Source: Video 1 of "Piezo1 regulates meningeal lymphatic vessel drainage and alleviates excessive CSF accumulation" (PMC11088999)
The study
The authors change Piezo1 activity in mice, genetically or with the chemical agonist Yoda1, and test what this does to lymphatic vessels and to the drainage of brain fluid. Part of the work uses collecting lymphatic vessels removed from the body.

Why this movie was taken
It is the untreated control, the first of six videos of one vessel; drugs (Yoda1, and L-NAME, which blocks nitric oxide synthase) are added only in later videos. A collecting lymphatic from mouse flank skin, connecting the axillary and inguinal lymph nodes, was excised, cleaned, tied onto glass pipettes and held at an internal pressure of 3 cmH2O in Krebs buffer. The methods give a bath temperature of 37 °C. The image is a single greyscale view through an inverted microscope, with no fluorescent marker. The mouse genotype is not stated for this vessel. The caption says about 2 min; no clock or scale bar is visible in the first and last frames, and the frame interval of this file is not given.

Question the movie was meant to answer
What does the vessel's diameter do over time in plain buffer, before any drug: does it change, how often and by how much?

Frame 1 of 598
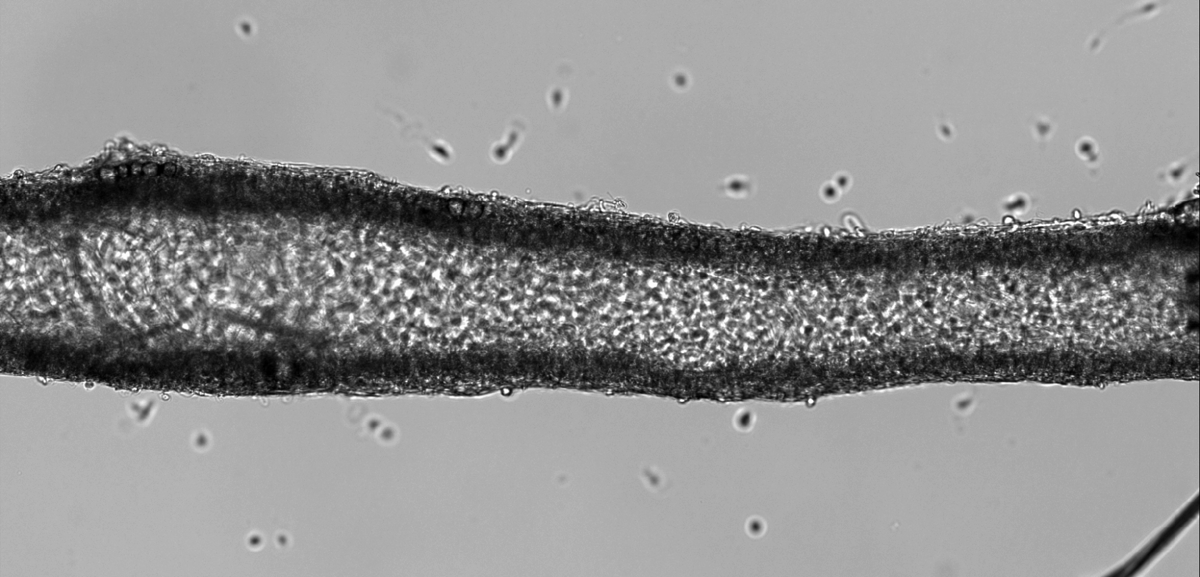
The collecting lymphatic is a small pump: an inner sleeve of lymphatic endothelium, a coat of lymphatic muscle cells and a thin outer connective-tissue layer, with one-way valves dividing it into segments. In collecting lymphatics generally, muscle cells fire spontaneous action potentials, helped by the chloride channel ANO1. L-type channels then admit calcium, and gap junctions spread the excitation so that a segment squeezes almost together. Stretch by internal pressure raises the pacing rate, while endothelial nitric oxide relaxes the muscle. Piezo1 could feed into this balance by letting calcium into endothelial cells, which is why Yoda1 and L-NAME come later. This recording sets the vessel's own baseline, with pressure held at 3 cmH2O and no nerves or incoming lymph to drive it.

The vessel is open and pressurised, its two walls well separated along its length, with scraps of adventitia still attached outside. It is wider toward one end, where faint curved and oblique lines cross the lumen; these are probably the leaflets of a valve in its sinus. The mottling between the walls could come from overlying wall cells, cells inside the lumen, or both. A single frame cannot tell whether the muscle is relaxed, holding tone or partway through a contraction.

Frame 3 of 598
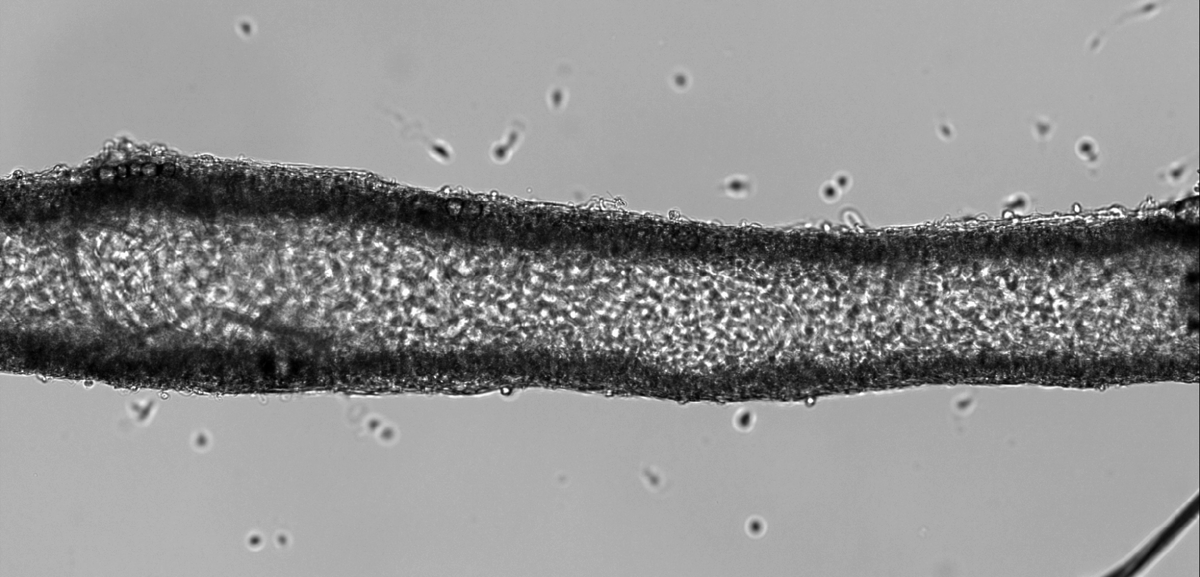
The narrower part of the vessel is widening, most likely because its muscle coat is relaxing and the held internal pressure is pushing the wall outward. Near the narrow end both walls move apart, the outer diameter gains about 5%, and the dark wall band thins as the clear lumen broadens. The gain fades toward the middle. The wider segment does the opposite: its flank draws in by about 1%, so its muscle is probably still finishing a squeeze.

If the file covers the stated 2 min evenly, this step lasts about 0.4 s, a speed that fits the start of refilling after a phasic contraction. In lymphatic muscle generally, calcium falls after the action potential, cross-bridges release and the wall recoils toward its diastolic size. The recording probably began as the narrow end turned from shortening to relaxing, while the wide segment lagged behind. Opposite movement in two parts of one vessel argues against a uniform pressure change, but no full contraction has been seen yet. A following squeeze would support spontaneous pumping.

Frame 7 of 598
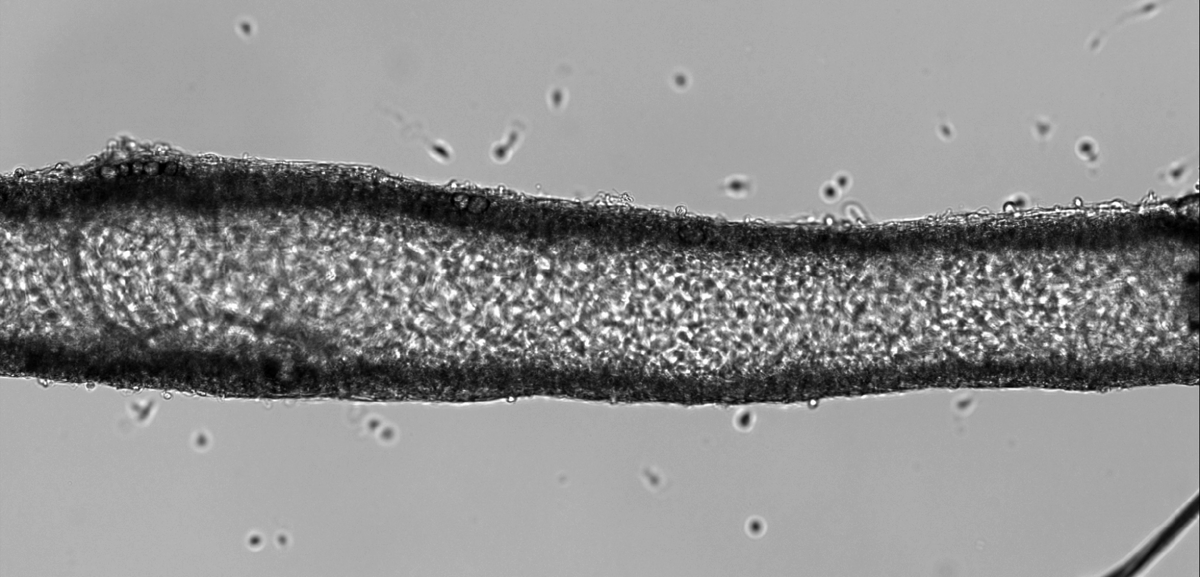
The muscle coat is now letting go along the whole vessel, and the relaxation has reached the middle and the flank of the wider segment, which had still been tightening. Both walls move outward there together, gaining roughly 5–9% in outer diameter, with a larger fractional gain in the lumen. A shallow inward step in one wall flattens, as if a patch that was still shortened has released. The narrow end widens by a further 5–6% and is now about 11% wider than at the start, so it is probably close to its full diastolic size for this beat.

Widening takes about 0.8 s (if the file spans 2 min), which fits cross-bridge release after a contraction. In other collecting lymphatics, contraction waves travel at 8–10 mm/s (PMC7600536), so a delay this long over a few vessel widths more likely reflects local differences in muscle relaxation or wall stiffness than conduction alone. Surface cells on the flank also shift slightly toward the narrow end, suggesting some lengthwise strain. The staggered start makes a uniform pressure rise an unlikely cause, but no squeeze has been seen yet.

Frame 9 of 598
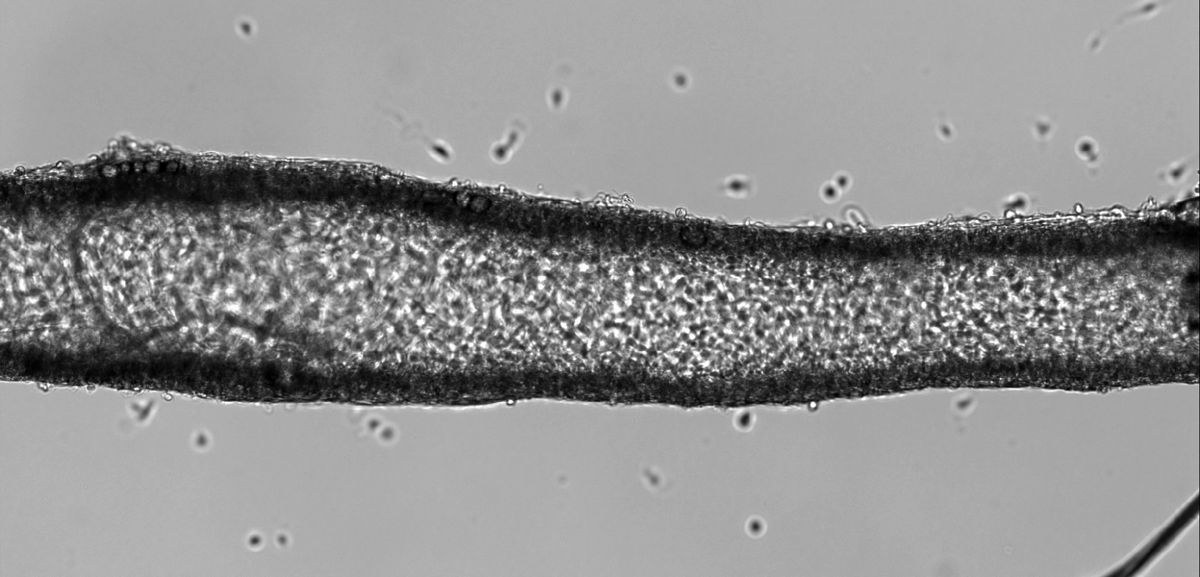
The two ends of the vessel are now in opposite phases. The muscle coat of the wider segment is still relaxing at full pace: its walls move apart by a further 3–4% of outer diameter, while the dark wall band thins and the clear lumen gains more. The middle has stopped widening, and surface cells on the flank have nearly stopped shifting lengthwise, so relaxation there is probably nearing its end.

The narrow end has turned and lost about 3–4% of its diameter, with the wall bands thickening. One wall moves inward while the opposite wall stays put; a sideways tug would have carried both walls the same way, so this is real narrowing and probably the muscle beginning to shorten again. The turn came as soon as full width was reached, with almost no resting phase. One part narrowing while another widens cannot be a uniform pressure change. A squeeze spreading along the vessel would confirm a travelling contraction.

The curved and oblique lines in the wide region are a little clearer, probably valve leaflets shifting with the wall or into focus; this does not show whether the valve is open.

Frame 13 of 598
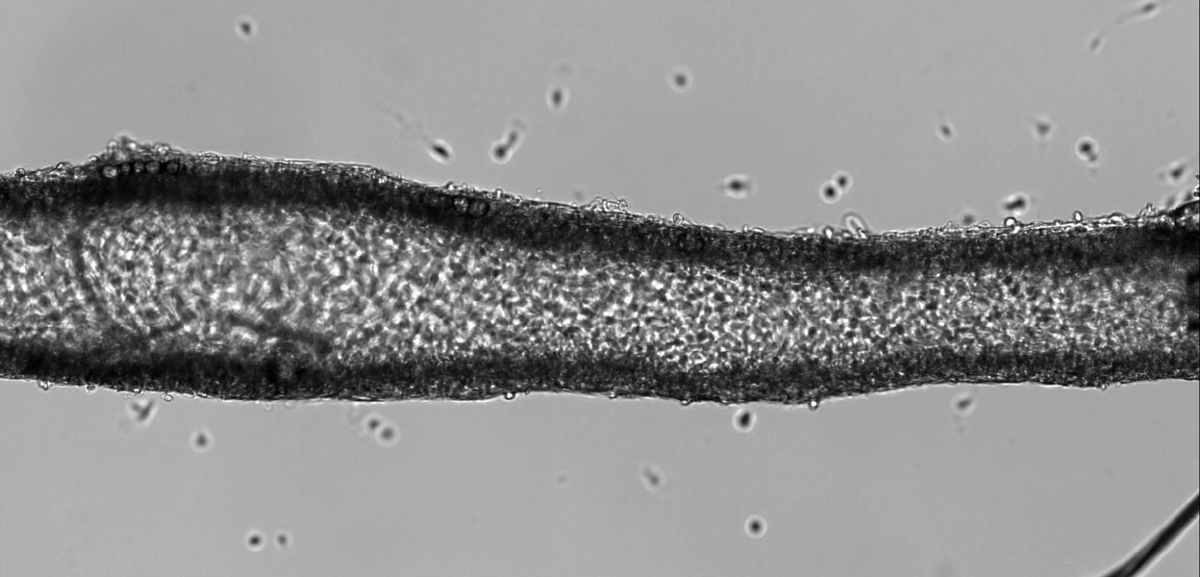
The muscle coat has switched from letting go to shortening. The middle and the narrow part of the vessel tighten by roughly 6–8% of outer diameter. Their walls move inward from opposite sides and the dark wall band thickens as the lumen narrows. The one-sided narrowing at the narrow end in the last note was therefore the first sign of this squeeze.

The wide segment follows later: its flank goes on widening for about two frames, then draws in by about 3–4%, while the region near the probable valve barely changes overall. Surface cells on the flank creep back toward the wide end, reversing their earlier drift. The narrow end also relaxed first, so activity may repeatedly start near or beyond it, although local differences in muscle strength could give the same order.

A turn from widening to narrowing at fixed set pressure favours renewed calcium entry and cross-bridge cycling, as expected of spontaneous pumping. At the narrow end the squeeze is already complete: diameter falls by about 10% from its widest, in roughly 1.2 s (if the file spans 2 min), back to its width at the start. The flank is still partway through, so its full amplitude is unknown.

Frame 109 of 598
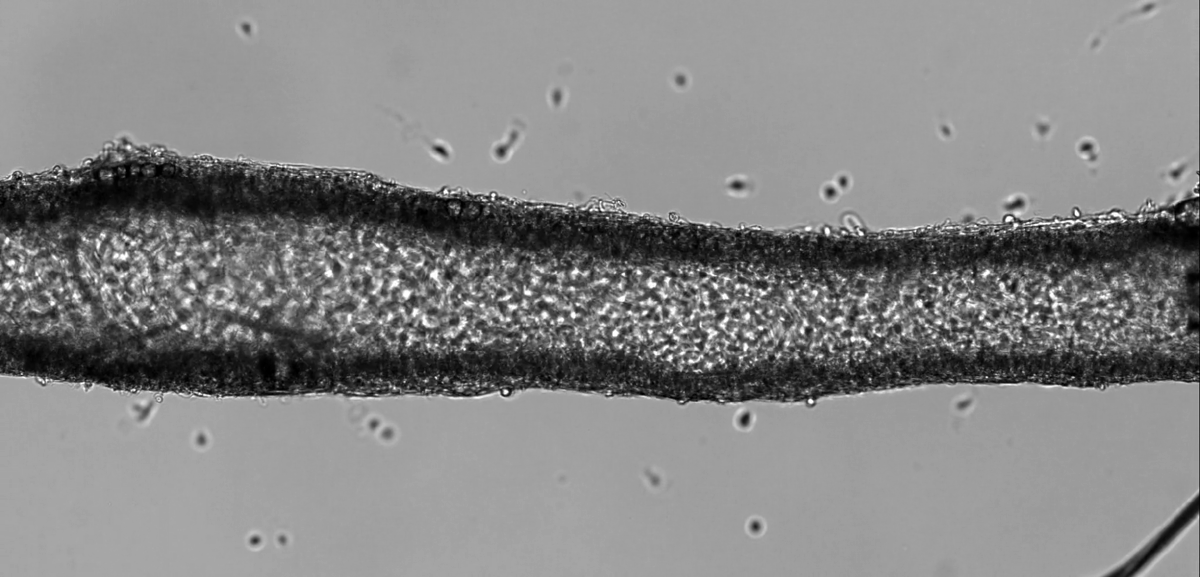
The lymphatic muscle coat is pumping rhythmically, with no external drive visible to account for it, and it has sped up. Seven more squeezes pass, each tightening and widening over a similar range, which strongly supports spontaneous pacing. The interval shortens steadily from about 14.5 frames to just under 12, or from roughly 21 to 25 beats per minute if the file spans 2 min, so the pacemaker is not yet at a fixed rate.

In the latest cycle, the flank of the wide segment stays narrow at first, widens fairly quickly on both sides, then tightens again more gradually. Its outer diameter changes by about 9–11%, with the wall bands thinning and thickening in step. The cycle takes about 12 frames, roughly 2.4 s.

The wide phase is brief, only about two frames, so the muscle probably begins shortening again before fully relaxing. In other lymphatics, fast pacing can shorten diastole and limit filling. Smooth, nearly sine-like beats are also described for this inguinal–axillary vessel in mice (PMC7600536), so the brief diastole may be its normal habit. The probable valve leaflets remain visible, but whether they open or close is unclear.

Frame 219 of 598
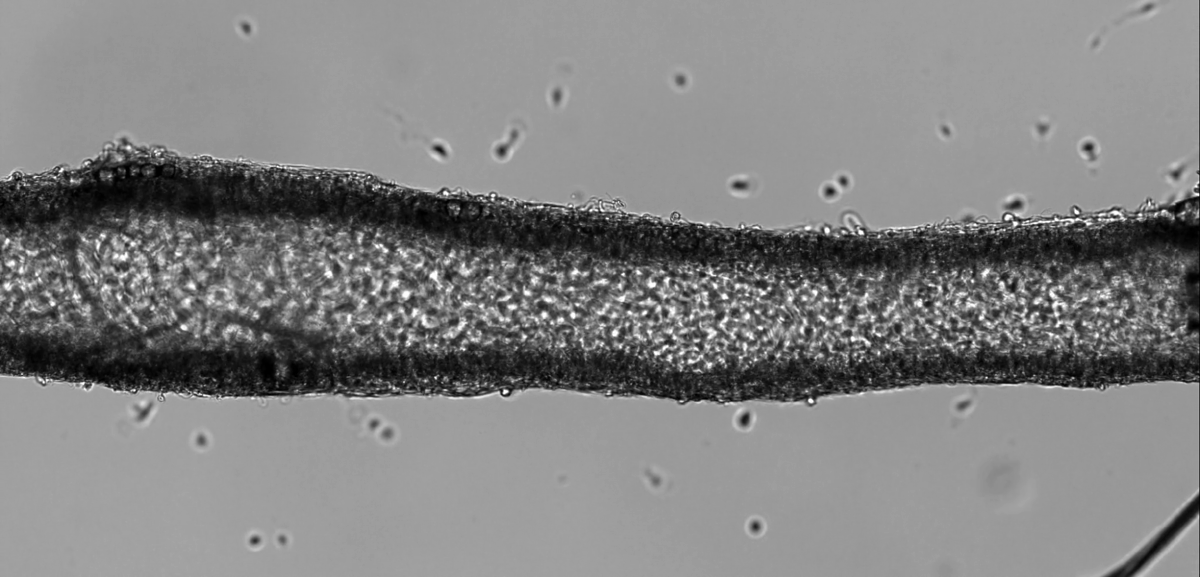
The muscle coat keeps beating with no visible drift in tone over roughly 22 s (if the file spans 2 min), but its rate has changed. Of nine beats, the first few come every 11–12 frames, about 26 per minute, and the last ones slow to about 14 frames, about 21 per minute. The earlier speeding-up has therefore reversed, as if pacemaker excitability rises and falls slowly. When tightened, the vessel has almost the same width and wall profile as at the last note, and its surface cells return to the same places. The flank of the wide segment swings by roughly 10–11% in outer diameter in the latest beat, so slower pacing brings no loss of squeeze and the muscle is probably resetting between beats without growing tension or fatigue.

The beat keeps its order along the vessel. The narrow part reaches its widest size first, tightens while the flank is still wide, and is already widening again as the flank finishes. This repetition favours excitation that regularly reaches the narrow part first, perhaps from a pacemaker near or beyond that end, although slower muscle in the wide segment could give the same lag. The flank tightens quickly at first, then more slowly. The leaflet lines persist, but valve opening or closing still cannot be read.

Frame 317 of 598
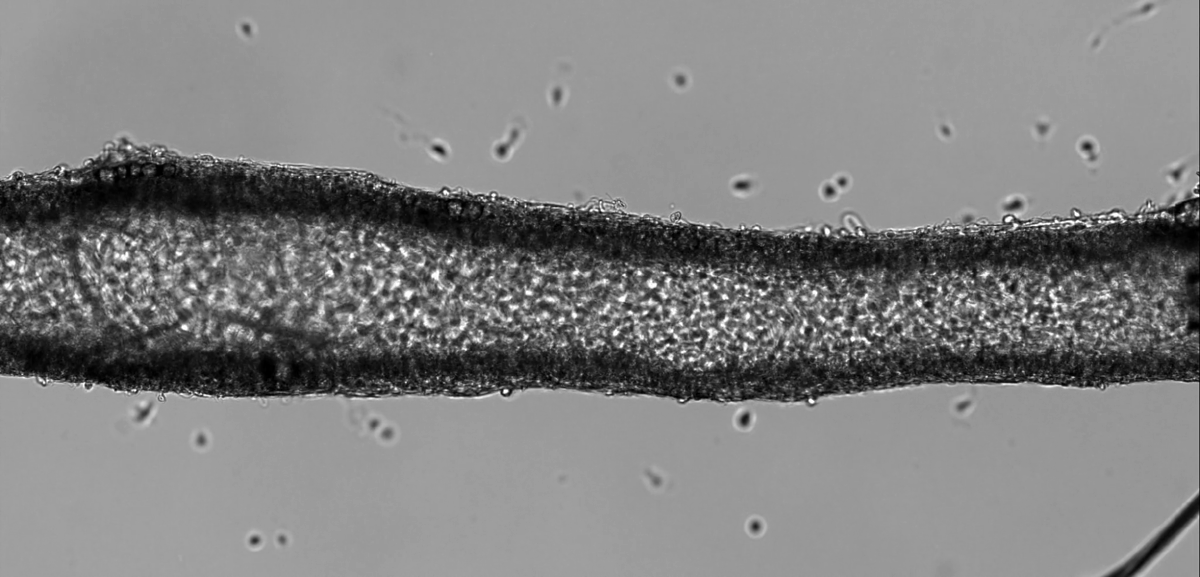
The muscle coat is still beating from the same baseline, so contraction and relaxation appear to remain in balance in plain buffer, without visible fatigue or build-up of tone. The tightened vessel matches its width and wall profile at the last note, about 20 s ago (if the file spans 2 min). The slower rhythm has settled: seven beats in a row come almost evenly, about every 14 frames or 21 per minute. The wide segment's flank swings by roughly 10–11% in outer diameter, proportionally more in the lumen.

The narrow part both widens and tightens before the flank, leaving a brief shoulder where shortened muscle meets relaxed muscle. The lag grows smoothly along the vessel to about 3–4 frames, or 0.7 s, over roughly four vessel widths. If the vessel is about 0.1 mm wide, that is well under 1 mm/s, far slower than the 8–10 mm/s of contraction waves in other mouse collecting lymphatics (PMC7600536), so slower muscle in the wide segment probably contributes. Surface cells on the flank shift toward the narrow end and return each beat, suggesting elastic, reversible lengthwise strain. The leaflet lines look a little bolder during widening, but valve opening remains unproven.

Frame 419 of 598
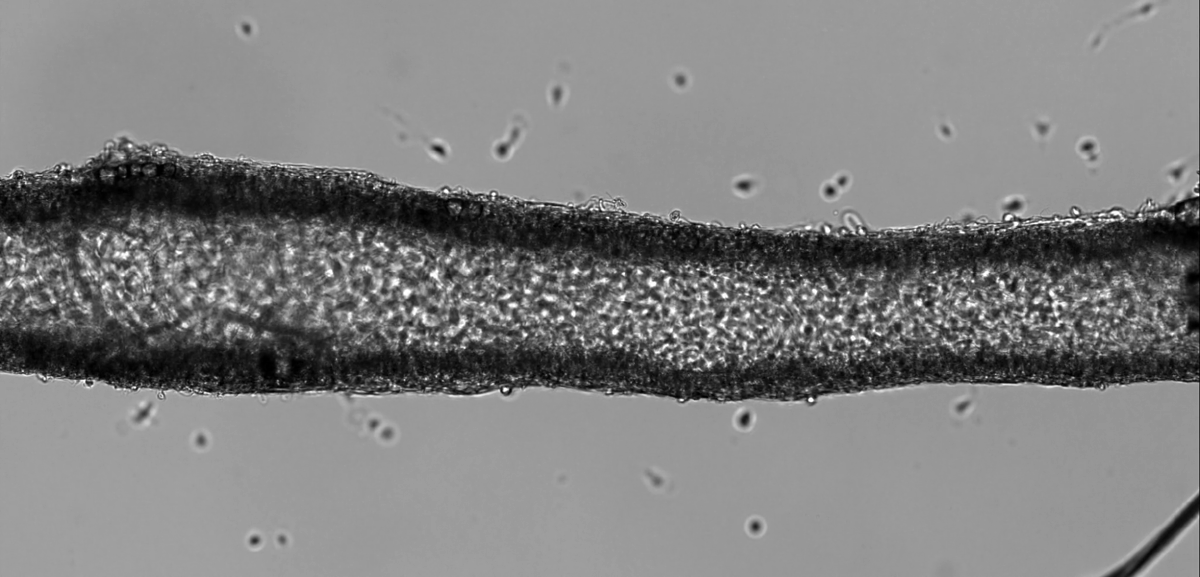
The muscle coat is still pumping with no sign of fatigue over about 20 s (if the file spans 2 min). Seven beats come slowly and evenly, about every 14.5 frames or 2.9 s, close to 21 per minute, and the squeeze has deepened slightly. In the latest beat the wide segment's flank swings by about 11–13% in outer diameter, up from 10–11%, mostly because the tightened vessel is about 1% narrower than at the last note. Longer intervals may give the muscle more time to recover and reload calcium, although a small rise in excitability or calcium sensitivity would look the same.

The beat is mildly asymmetric. The flank does most of its widening within 3–4 frames, stays wide for about 2, does most of its tightening in about 4, then settles slowly. The muscle therefore spends much of each cycle near its shortened state, which probably limits filling. Basal endothelial nitric oxide may keep the squeeze shallow, but only the later L-NAME videos can test that.

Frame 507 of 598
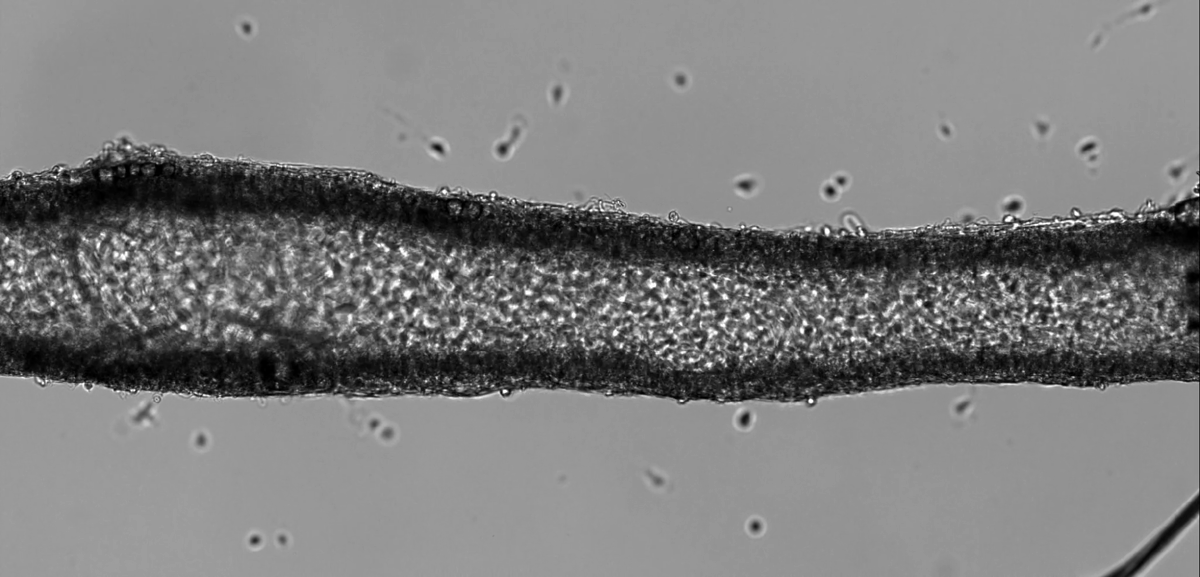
The lymphatic muscle coat is still pacing itself, and its pacemaker has sped up again. Over seven beats and about 18 s (if the file spans 2 min), the interval shortens from about 14 frames to 11, or from roughly 21 to 26 beats per minute. The vessel again sits near its tightened width. The wide segment's flank is about 2% wider than at the last note, partly because its muscle is still finishing the squeeze and partly because the faster beats squeeze slightly less deeply.

In the latest beat, the flank widens within about 4 frames and then tightens more slowly, swinging by about 9–10% in outer diameter, down from 11–13%. Faster pacing with a smaller squeeze is familiar in lymphatics when pressure rises (PMC7600536); here the set pressure is constant, so less time for relaxation and refilling is a likely reason. The narrow part has already shortened while the flank is still wide, so the fixed order persists and excitation probably still enters from that side.

A 9–10% swing changes outer cross-section by nearly a fifth, and the lumen by more, so each beat could move a modest volume. The leaflet lines persist without showing whether the valve opens.

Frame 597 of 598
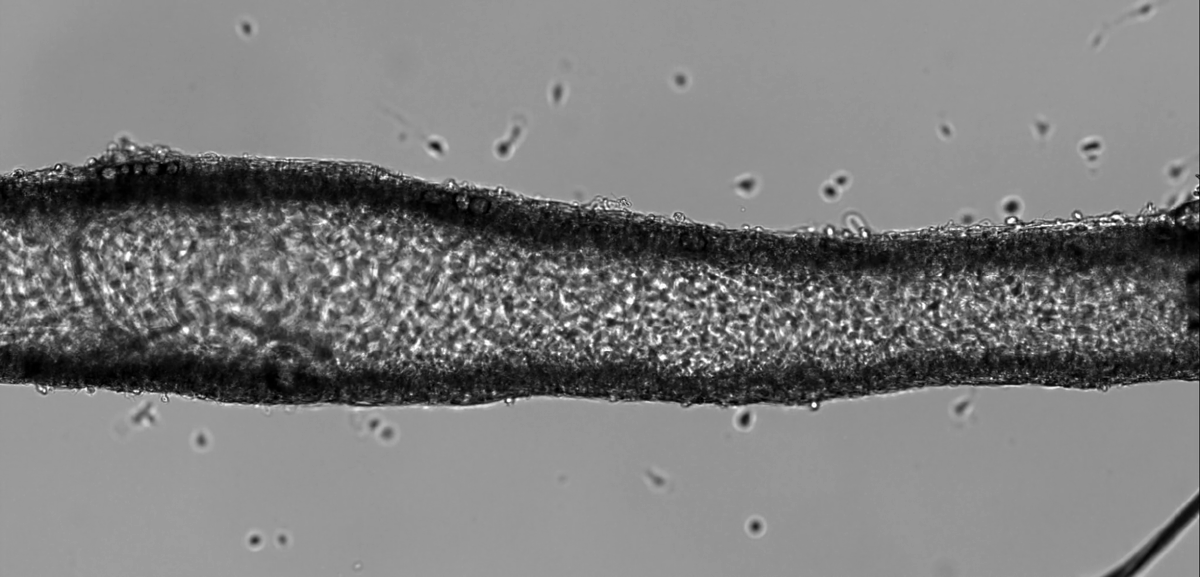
The lymphatic muscle coat ends the control recording still pumping, caught at the opposite phase of its beat. The wide segment's flank is relaxed and about 8–10% wider than in the last note, where it was nearly tightened, so this difference is beat phase and not loss of tone. Seven beats have passed, first every 11–12 frames, then slowing to about 13. In the latest cycle the flank tightens, stays narrow briefly, then widens within about 4 frames, returning to its starting width after about 13. The narrow part has already shortened again, so the activation order still holds.

The valve leaflet lines are clear while the sinus is distended, but neither opening nor closing can be shown.

The baseline answer is therefore an unbroken rhythm whose rate wanders slowly: about 20 to 27 beats per minute and 23 on average if the file spans 2 min, with diameter swings of roughly 9–13% on the flank and only a few percent beside the valve. The vessel probably has contractile capacity in reserve, perhaps limited by basal nitric oxide or partial activation, so later drugs could shift rate, tone or amplitude either way. Nothing here tests Piezo1 itself.

